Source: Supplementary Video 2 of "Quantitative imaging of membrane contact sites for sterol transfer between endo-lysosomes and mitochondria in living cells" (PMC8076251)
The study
The authors use fluorescence microscopy and image analysis to measure where late endosomes and lysosomes lie relative to mitochondria in human skin fibroblasts, and how both organelles move. The background is cholesterol transport and Niemann-Pick type C disease, caused by loss of NPC1 or NPC2 function.

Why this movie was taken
It is one of several zoomed regions from time-lapse recordings of the dynamics of the two organelles. The cells are living fibroblasts from a patient lacking functional NPC2, given 100 nM Alexa546-NPC2 protein for 72 h (red, marks endo-lysosomes that took up the protein) and MitoTracker Green for 30 min (green, mitochondria). Imaging was on a spinning disk confocal microscope (60x, NA 1.4) at 37 °C. It is a single two-colour merged panel. Recordings were taken at one image per second for 3 min; the file has 40 frames, and which part of the recording they cover is not stated. No clock or scale bar is printed.

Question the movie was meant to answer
How do the shape and connections of the mitochondrion behave over time?

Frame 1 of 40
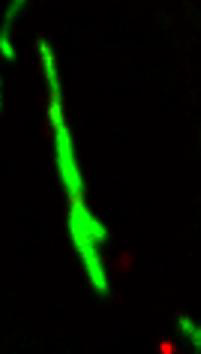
This patient fibroblast lacks working NPC2, the soluble protein that takes cholesterol from inside late endosomes and lysosomes and passes it to NPC1 in their membrane for export. Without it, cholesterol builds up there. The cell has been fed Alexa546-NPC2, which fibroblasts take up by endocytosis, so the label marks endo-lysosomes that received the missing protein. MitoTracker Green fills the mitochondria, which in fibroblasts are normally tubules moved along microtubules and reshaped by fusion (mitofusins, OPA1) and fission (DRP1, often at sites marked by ER or lysosomes). The movie asks how one mitochondrion holds or changes its shape and connections over seconds.

At the start, this mitochondrion is a long, apparently continuous tubule, well separated from its neighbours. Its width is uneven: a thin segment leads into thicker ones, and a dimmer, narrow neck joins the middle to a broad end carrying a short side branch. The neck could be a future fission site, a recent fusion joint or simply a thin stretch; one frame cannot tell. The branch may be a growing tip or a folded arm. A faint NPC2-bearing endo-lysosome, perhaps out of focus, lies near the branched end without clear contact, and a brighter one sits near another mitochondrion.

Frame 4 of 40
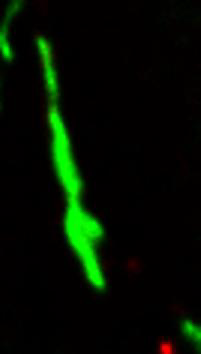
The mitochondrion stays in one piece while its side branch changes shape, bending and rounding within about three seconds if the frames keep the one-per-second recording rate. The branch goes from a pointed arm to a blunt lobe lying closer to the trunk, with a slightly dimmer patch between them. This favours a flexible arm folding back over a tip growing outward, though whether its membrane has touched or fused with the trunk cannot be resolved. Motor pulling or cytoskeletal forces probably bend it.

The neck above the branch persists without parting, and its MitoTracker signal is a little stronger now, so it shows no progress toward fission. Farther up, the small swelling has blended into the thick middle segment, leaving a dim, narrow stretch before the thin end. Matrix and membrane may have shifted along the tubule, or it may have tilted in focus. The faint NPC2-bearing endo-lysosome drifts slightly away from the mitochondrion, so it gives no sign of driving these changes.

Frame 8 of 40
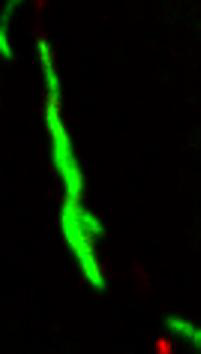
The mitochondrion keeps bending its side branch without losing its overall connection. The branch first lies against the trunk as a rounded lobe, with a dim centre that suggests a tight loop. It then opens to a point, and is now a thin arm running beside the trunk, joined near the neck and separated by a dim cleft. This reopening argues against stable fusion of the tip with the trunk. Any contact was probably brief apposition, though overlap in depth could look similar.

The neck stays narrow but unbroken, and the dim stretch below the thin end now carries more MitoTracker signal. Neither constriction has progressed to fission; thin places in this tubule seem to come and go as it flexes.

The neighbouring mitochondrion extends its tip toward the main one, mostly in the last second, a jump that fits motor-driven movement along a microtubule. The bright NPC2-bearing endo-lysosome lies beside this path rather than ahead of it, so it does not look like the target. The fainter endo-lysosome drifts farther off and flickers from second to second, probably by bobbing through the focal plane, so it still shows no link to the branch's reshaping.

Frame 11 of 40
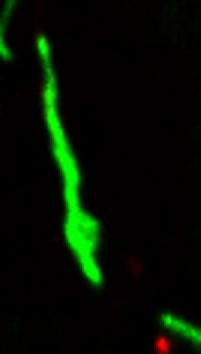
The mitochondrion folds its side arm back against the trunk again, so the arm repeatedly opens and closes instead of settling into one form. The arm first extends as a slender, pointed process. Its tip then curls toward the trunk around a dim gap, and in the last second the gap largely fills, leaving a rounded lobe with a mottled centre. That speed suits bending or rotation of an existing tubule better than growth. Tip-to-side fusion could also close such a loop, but MitoTracker cannot show whether the membranes joined, and the previous closure reopened.

The neck above the arm straightens and evens out as its kink relaxes, which argues against it being a fission site and suggests that bending or tilt made it look pinched. The thin stretch now lies nearer the far tip, between two swellings, still continuous.

The neighbouring mitochondrion's tip advances, slips back and advances again, for a small net gain toward the main mitochondrion. Such back-and-forth steps fit opposing motors on a microtubule, although only its front end is in view. The faint NPC2-bearing endo-lysosome stays visible but apart from the mitochondrion.

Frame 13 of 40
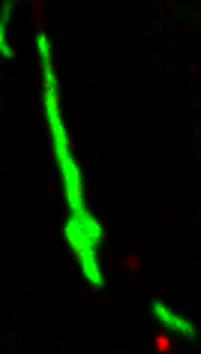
The mitochondrion draws its folded arm into a tighter, rounder knot. Over two seconds the broad lobe becomes a compact bulb with a shrinking dim centre, and the trunk below it emerges as a distinct, narrower tail. A tubule coiling closely on itself would look like this. Tip-to-side fusion closing a small ring, or local swelling, remains possible, but the centre is too small to resolve and the arm has reopened before. Near the far tip, the thin stretch dims and then recovers some MitoTracker signal, so it still shows no completed fission.

The neighbouring mitochondrion moves steadily toward this one, and its rear end comes into view, showing a short rod, unless the rest lies out of focus. Both ends shift the same way, which suggests transport of the whole organelle, probably by motors. The bright NPC2-bearing endo-lysosome stays almost in place as the rod slides past, so the two do not appear firmly tethered.

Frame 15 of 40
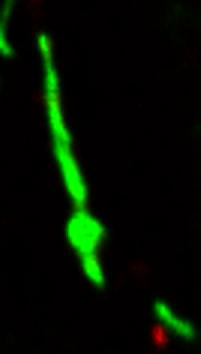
The mitochondrion's knot is still a folded arm, briefly loosening and closing again. One second in, a cleft opens from the side of the bulb, showing a hooked arm with its tip separate from the trunk. This argues against the ring having sealed by fusion in the previous interval. A second later the cleft fills and the bulb is compact again, by tight apposition, overlap in depth or possibly fusion this time.

Meanwhile the neck above the bulb thins and dims progressively, and a milder waist appears below it. My earlier view that the neck was unlikely to be a fission site now looks too firm. DRP1 constriction is possible, but so is stretching as the arm coils, and faint MitoTracker signal still bridges the gap. No NPC2-bearing endo-lysosome is visible at this neck.

The neighbouring rod has nearly stopped, while the bright NPC2-bearing endo-lysosome moves closer to its side and lengthens. That proximity alone does not show a membrane contact.

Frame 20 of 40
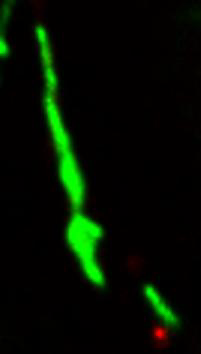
The mitochondrion reopens its knot within a second and then holds the side arm partly unfolded. The bulb becomes a pointed arm standing off the trunk, then a blunter one, so the last closure was again reversible and stable tip-to-trunk fusion is unlikely. The waist below the bulb vanishes as the arm opens, so it was probably made by the fold rather than by constriction. The neck above stays thin and dim yet bridged by MitoTracker signal for all five seconds; this persistence keeps fission possible but shows no progress toward it.

The far tip extends quickly late in the interval, then partly recoils, while the trunk below barely moves. This suggests a pull, probably from motors, that stretches the thin end segment without breaking its narrow junction.

The neighbouring rod advances, slips back and advances again, straightening as it goes. The bright NPC2-bearing endo-lysosome hardly moves and rounds up, ending beside the rod's rear, which further argues against a firm tether.

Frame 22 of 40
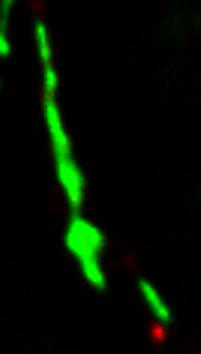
The mitochondrion folds its side arm back against the trunk again, over two seconds: a faint cleft still marks the arm's edge after one second, then the bulb looks almost uniform. The waist below the bulb returns with this closure, which supports the fold as its cause. As before, the merged signal cannot show whether membranes fused.

The neck above lengthens and dims as the bulb shifts slightly away from the middle segment. Stretching would explain this, though DRP1 constriction could add to it; MitoTracker still bridges the neck, so fission is not shown. The far end becomes beaded, with a second dim gap beside the older narrow junction, and the middle segment gathers into a shorter swelling below a dimmer stretch. Tension along the tubule could redistribute matrix this way, but focus changes could mimic it.

A third, faint NPC2-bearing endo-lysosome, so far only glimpsed at the edge of the field, now lies just beyond the far tip, in line with the tubule but not touching it. The two may share a track. The neighbouring rod advances mainly in the first second, then nearly stops, while the bright endo-lysosome stays behind, again without sign of towing.

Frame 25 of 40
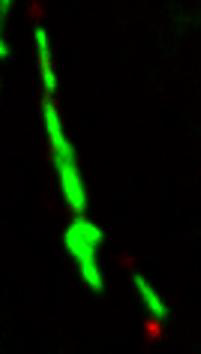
The mitochondrion starts to loosen its knot again, this time over about three seconds. A small dim centre becomes a slit, then reaches toward the outer edge and outlines a hooked arm. The latest closure therefore looks like another tight fold rather than a stable, sealed ring.

The neck above first fades to its faintest so far, about a quarter of the display range, then shortens and recovers a little as the middle segment extends toward the bulb. That turn fits relaxation of a stretch better than advancing DRP1 constriction. The far-end beading also smooths out as the tip draws back slightly, so the newer dim gap was transient. The older junction beside it, however, becomes dimmer and narrower in the last second. It is now a stronger fission candidate, but a trace of MitoTracker signal remains and separation is unproven. The middle segment develops a mottled, dim patch, perhaps a local fold or twist.

The rod advances only slightly, and the bright NPC2-bearing endo-lysosome shifts the same way, staying near its rear. This small shared movement leaves a loose association possible, but does not show tethering. The third endo-lysosome stays just beyond the far tip.

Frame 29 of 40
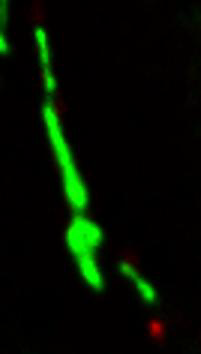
The neighbouring rod advances toward the main mitochondrion and thins in its middle, leaving a broader front and rear joined by a dimmer waist. Its front and rear both move forward, consistent with transport along a microtubule. Uneven pulling could stretch the waist, though early DRP1 constriction or tilt could look similar; the rod remains continuous. The bright NPC2-bearing endo-lysosome stays behind, so the small shared movement I noted earlier was not lasting association. The rod's front instead reaches the faint endo-lysosome, which hardly moves; their signals meet, but a membrane contact cannot be resolved.

The main mitochondrion folds its arm shut again: the dim cleft persists for about two seconds, then shrinks to a small central pit, cutting short the loosening. The middle segment loses its mottled patch and becomes smoother, as expected if a local fold or twist relaxed.

The far junction flickers, brighter and dimmer on alternate seconds with a falling trend, and beading returns beside it. Weak NPC2 signal appears on and beside this junction, probably another endo-lysosome. In HeLa cells lysosomes sat at 43 of 73 mitochondrial division sites (PMC8429648), so this makes the junction a more interesting fission candidate, but neither contact nor a break is shown.

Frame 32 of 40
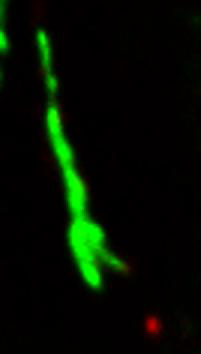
The neighbouring rod-shaped mitochondrion travels into the main one and meets it beside the folded arm, a possible start of fusion. Its front advances each second; a faint MitoTracker bridge appears first, then front and trunk signals merge as the rear catches up quickly. Whole-organelle movement again suggests motor transport. Mitofusins could now tether the outer membranes, but docking or overlap in depth would look the same. The rod stays dimmer than its partner, so matrix mixing is not shown.

The rod's waist fills within a second, so it was probably stretch or tilt rather than fission. The faint NPC2-bearing endo-lysosome barely moves as the rod slides past, ending at its rear tip: close passage, without evidence that it guides the meeting.

The main mitochondrion's arm opens for two seconds, then its cleft fills as the rod arrives, perhaps by refolding or by the rod lying across it. The neck above thickens and brightens, strongly weakening the fission reading there. The far junction does the opposite: its MitoTracker signal falls to about a tenth of the display range, little more than blur from its two ends would give, then partly returns. Matrix continuity there is in doubt for about a second, with weak NPC2 signal still alongside, but the two ends do not drift apart as separated pieces usually would.

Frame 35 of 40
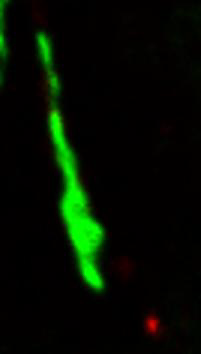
The neighbouring rod-shaped mitochondrion is taken into the outline of the main one, a step compatible with fusion but not proof of it. Its exposed rear shortens and swings toward the trunk in the first second, then is no longer separate a second later. As the rod disappears, the trunk thickens around the former neck, and by the last second a new swelling bulges from the opposite side above the bulb, with a dim pit at its centre. The rod may be sliding over or under the trunk, perhaps along a shared microtubule, or mitofusins and OPA1 may have joined the membranes and let its matrix redistribute. The middle segment thins meanwhile, losing about a tenth of its MitoTracker signal, so part of the thickening may be the main mitochondrion's own matrix moving down the tubule. The trunk's signal is near the display limit, so added brightness cannot separate these readings. The dim pit slightly favours two bodies lying side by side or a fold.

The faint NPC2-bearing endo-lysosome stays behind, clear of the mitochondrion, so its contact with the rod was passing. The far junction gains MitoTracker signal, then dims again as the adjoining bead thins. This flicker leaves it without a lasting break.

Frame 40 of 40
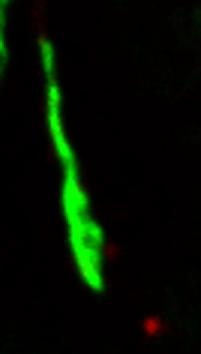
The merged mitochondrion stays as one outline for the last five seconds and the rod never re-emerges, which moderately favours fusion. The rod could still lie alongside the trunk, and without separate matrix labels this stays unproven. The swelling above the bulb persists but flattens on one side, leaving a lobe and notch on the other, as two apposed bodies or a fold would.

The side arm still flexes: the waist below the bulb disappears, then a dim cleft opens to the outer edge and, a second later, becomes a pit with a faint outer rim. A loop closing by contact would look like this, though earlier closures reversed.

At the far end, the gap beside the middle segment again nearly loses its MitoTracker signal, then refills within a second as the tip draws back. Relaxing tension explains this better than fission, although a very brief break and rejoining cannot be excluded. A narrow junction remains nearer the tip.

The faint NPC2-bearing endo-lysosome approaches the loop and stops beside it, without proven contact; the bright one barely moves. The third one, beyond the far tip, ends with its signal meeting that tip as the tip recoils. Overall, the mitochondrion's shape changes within seconds, while no lasting break is seen.

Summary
Mitochondria in fibroblasts are tubules that motors and the cytoskeleton move and bend, while fusion and fission remake their connections. Times assume that the 40 frames are consecutive at one per second.

The main mitochondrion changed local shape within seconds, and stretched by about 7% around 18–29 s before its far tip recoiled. Its side arm repeatedly folded against the trunk and reopened: folded by 10 s, partly open at 19 s, a tight knot at 28 s and a loop with a dim centre at 39 s. The neck above it evened out (10 s), thinned (14–28 s, faintest at 22 s), then thickened (31 s). The junction toward the far tip flickered from 24 to 35 s, nearly losing its MitoTracker signal at 29 s and 35 s, and was bridged again by 37 s.

A neighbouring rod-shaped mitochondrion travelled in, probably along a microtubule, met the trunk around 29–31 s and was no longer separate by 33 s. It did not re-emerge.

The bright endo-lysosome carrying Alexa546-NPC2 moved little; the faint one passed close to the rod and ended beside the loop. Weak NPC2 signal also lay beside the far junction around 26–34 s, and a third endo-lysosome sat just beyond the far tip. None visibly drove the shape changes.

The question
The mitochondrion's shape is highly changeable, while its connections mostly persist. The arm folds and unfolds (frames 1, 11, 20, 29, 40), so its closures look like reversible apposition rather than stable tip-to-side fusion. Constrictions appear and relax without a lasting break: the neck is narrow in frames 20 and 29 and gone in frame 40, and the far junction is nearly dark in frames 30 and 36 and bridged in frames 38 and 40. In the paper's fission movie, by contrast, the two pieces end up separated by a wide dark gap for many seconds.

One new connection probably forms when the rod joins the trunk (frames 30–34, no re-emergence through 40). The authors describe this movie as the fusion of one mitochondrion, which fits that event.

The movie answers the shape part clearly and the connection part only partly, because MitoTracker in one merged, near-saturated view cannot separate fusion from overlap, or a thin bridge from a brief break.

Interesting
First, the rod's arrival coincides with thickening of the neck. The rod's matrix may have entered through a fusion, the rod may merely lie across the neck, or the main mitochondrion's own matrix may have moved down, because its middle segment thins at the same time. I am moderately confident of fusion. Photoactivating matrix GFP in one partner and watching it spread, with mitofusin or OPA1 knockdown as control, would decide.

Second, the narrow places come and go as the tubule flexes and its far tip extends and recoils. They may be tension-driven pearling that DRP1 need not cut; reversible pearling within seconds is known (PMC13627768). Light damage is another option: in DRP1-depleted fibroblasts, imaging produced reversible beading, though with red mitochondrial dyes rather than MitoTracker Green (PMC11853634). I am confident that the constrictions reverse, but not of the cause. Imaging tagged DRP1 and ER, depolymerising microtubules and lowering the light dose would test it.

Third, endo-lysosomes lie near several active places: the rod's front and then the loop, the far junction when it is darkest, and the far tip. Lysosomes mark over half of division sites in HeLa cells (PMC8429648), yet here no division follows. They may share microtubules or touch briefly; chance is equally plausible, and my confidence is low. Labelled microtubules, a split-fluorescent contact reporter and comparison with randomised positions across many cells would help; testing a role for NPC2 needs cells not given it, with endo-lysosomes marked another way.

